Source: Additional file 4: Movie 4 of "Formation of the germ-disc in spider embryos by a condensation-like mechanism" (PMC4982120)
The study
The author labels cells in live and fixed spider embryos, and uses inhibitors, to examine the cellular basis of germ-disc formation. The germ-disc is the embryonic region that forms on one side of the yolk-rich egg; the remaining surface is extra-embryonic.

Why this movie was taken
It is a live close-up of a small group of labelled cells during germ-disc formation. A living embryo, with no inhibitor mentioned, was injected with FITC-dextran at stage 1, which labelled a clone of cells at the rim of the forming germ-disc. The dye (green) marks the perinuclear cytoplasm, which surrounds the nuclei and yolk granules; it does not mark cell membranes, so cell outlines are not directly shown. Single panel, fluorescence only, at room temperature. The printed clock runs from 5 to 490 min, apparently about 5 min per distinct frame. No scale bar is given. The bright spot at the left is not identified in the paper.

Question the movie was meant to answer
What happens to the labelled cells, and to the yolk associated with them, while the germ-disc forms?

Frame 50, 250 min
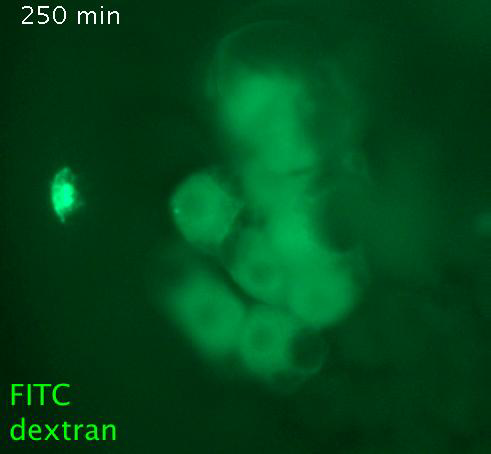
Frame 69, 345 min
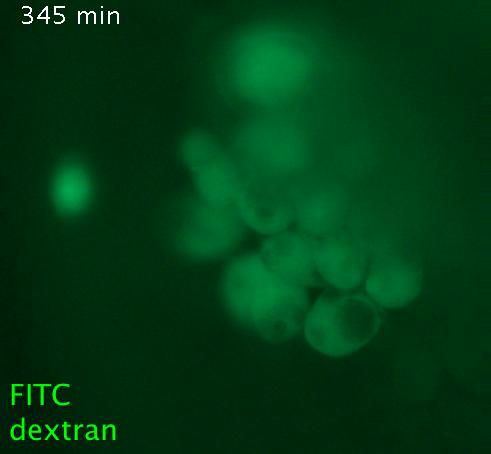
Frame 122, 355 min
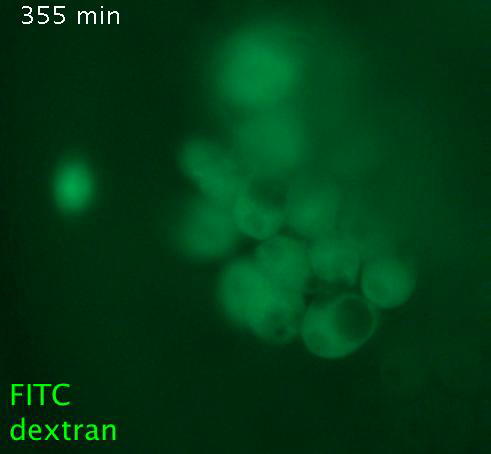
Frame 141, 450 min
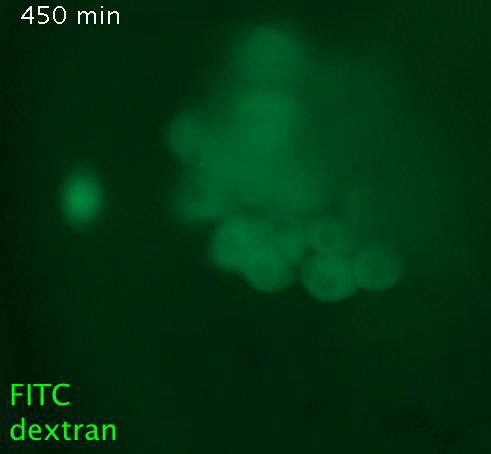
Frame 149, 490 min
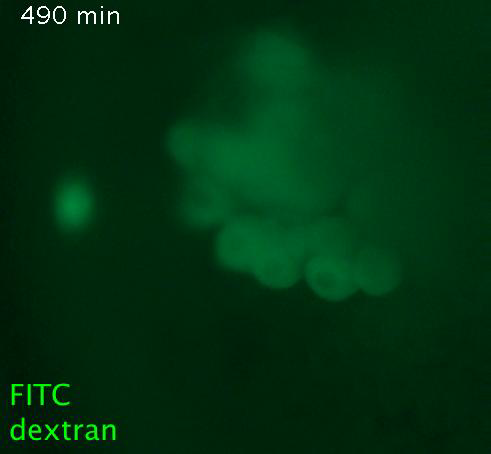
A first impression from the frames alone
Two separate daughters lose their large yolk body at nearly the same time, in early interphase after division. Seen: both daughters carry one large eccentric dark body after the second division, about 320-360 min. The middle one fades at about 365-385 min and the lowest one at about 355-395 min, while their nuclei remain visible and the lowest cell becomes rounder and smaller. Inference: unloading may be tied to a cell-cycle phase or a shared developmental signal rather than to each cell's local mechanics, with nuclear centring as the readout. A common change of depth could mimic this, but the lowest cell stays sharp through its loss.

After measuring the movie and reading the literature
Two cells lose sight of yolk together
In a forming spider germ-disc, one cell clearly loses sight of its large yolk granule about 90 minutes after dividing and a second, poorly focused cell seems to do so at about the same time, but the two cells were born together and other yolk bodies vanished at other times, so the movie does not tie unloading to the cell cycle.

The test this claim needs is granule loss against each cell's own mitosis, in volumes and in many cells. It cannot be run here: there are two cells, both cleaved by 310 min, in one focal plane. A weaker test, whether their shared timing stands out, came out against the claim. Dark points chosen at random in the upper clone halve their contrast at 390-410 min in 33% of 72 cases.

Germ-disc cells of this spider start full of yolk and end compact. In one of the two named cells, the lowest, loss of the granule from view is clear. Contrast is about 0.46 at 325-355 min and at most 0.05 from 415 min, with a cell edge that stays sharp and retracts. In the second, the middle cell, the body is clear before division but afterwards is a blurred patch, only partly framed by dye. It fades from 0.38 to 0.20 between 360 and 400 min while that region loses detail, although the nucleus stays visible to 400 min. Half contrast is passed at about 400 and 405 min. Both bodies had already dipped and recovered, at 315 and 345 min, so disappearance from view is not proof of removal.

A link to early interphase is not supported. Time since division and clock time are the same for these cells. In the cycle before, the lowest lineage kept a dark body from 100 to 305 min, despite passing the same age; before about 230 min that body is called yolk by eye. Of four bodies that can be followed, two fade near 400 min, one goes at 240-255 and one at 295-305, though the last two coincide with focus changes. The paper's colchicine embryos form a germ-disc without division, but their yolk was not scored per cell.

The simplest account is the author's. Cells condense and the granule sinks or is excluded. Supplementary Fig. S3b-b''' shows what matches this lowest cell, and its legend leaves the two fates open. That fate, any force and any timing signal remain untested here.

None of three other movies resolves granules, and searches found no study of this timing. What is left beyond the paper is a possible second cell fading at about the same time. It is a weak lead.

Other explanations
Rivals overlap and do not sum to one. (1) Cell-cycle trigger in early interphase: about 0.07. For: 2 of 2 named cells fade about 90 min after division. Against: the same lineage kept its body at that age in the previous cycle (about 0.42-0.49 at 130-180 min, to 0.52); 2 of 4 followed bodies go at other phases (focus-confounded); age and clock time are confounded; the paper's colchicine embryos form a germ-disc without division, though yolk per cell was not scored. (2) Depth, tilt or occlusion without real unloading: about 0.45 for the middle body, 0.15 for the lowest. For: both contrasts dip and recover; the upper clone loses detail; random points there halve at 390-410 min in 33%. Against: sharp lowest edge; middle nucleus visible to 400 min. A basal shift inside the cell would also look like this. (3) Shared, division-independent developmental signal: about 0.15. For: near-equal times. Against: nothing separates it from compaction, and the random-point control weakens the coincidence. (4) Fragmentation or digestion in place: about 0.08. For: small dark bodies in the gap beside the lowest cell at 355-430 min. Against: they are present before its body fades.

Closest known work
PMC4982120 (source; opened by passage): the same lowest cell, granule and disappearance are reported. Left as new: only that a second cell may fade at about the same time, which failed to stand out from a random-point control. Its cited P. japonica and amphipod work on yolk extrusion was not opened. PMC9574639 (opened by keyword) and PMC7082966 (opened by keyword): passages returned say nothing on granule timing. PMC9259616 (search result only): cell-cycle length and density in a cricket blastoderm; abstract does not concern yolk unloading.

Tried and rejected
Bright spot as focus reference: one blur step at 295 min, then flat, but its width is window-limited and it may lie off the cell layer. Fixed-line kymograph of the middle patch: dominated by cell movement. Rim-to-minimum ratio for a dye ring in the previous cycle: uninformative, 1.0-1.1, so enclosure before about 230 min is judged by eye. Random-point control for synchrony: came out against the synchrony being special. Movies 3, 6, 9: no single granules resolved. Seven literature searches: no paper on yolk-granule loss against time since mitosis.

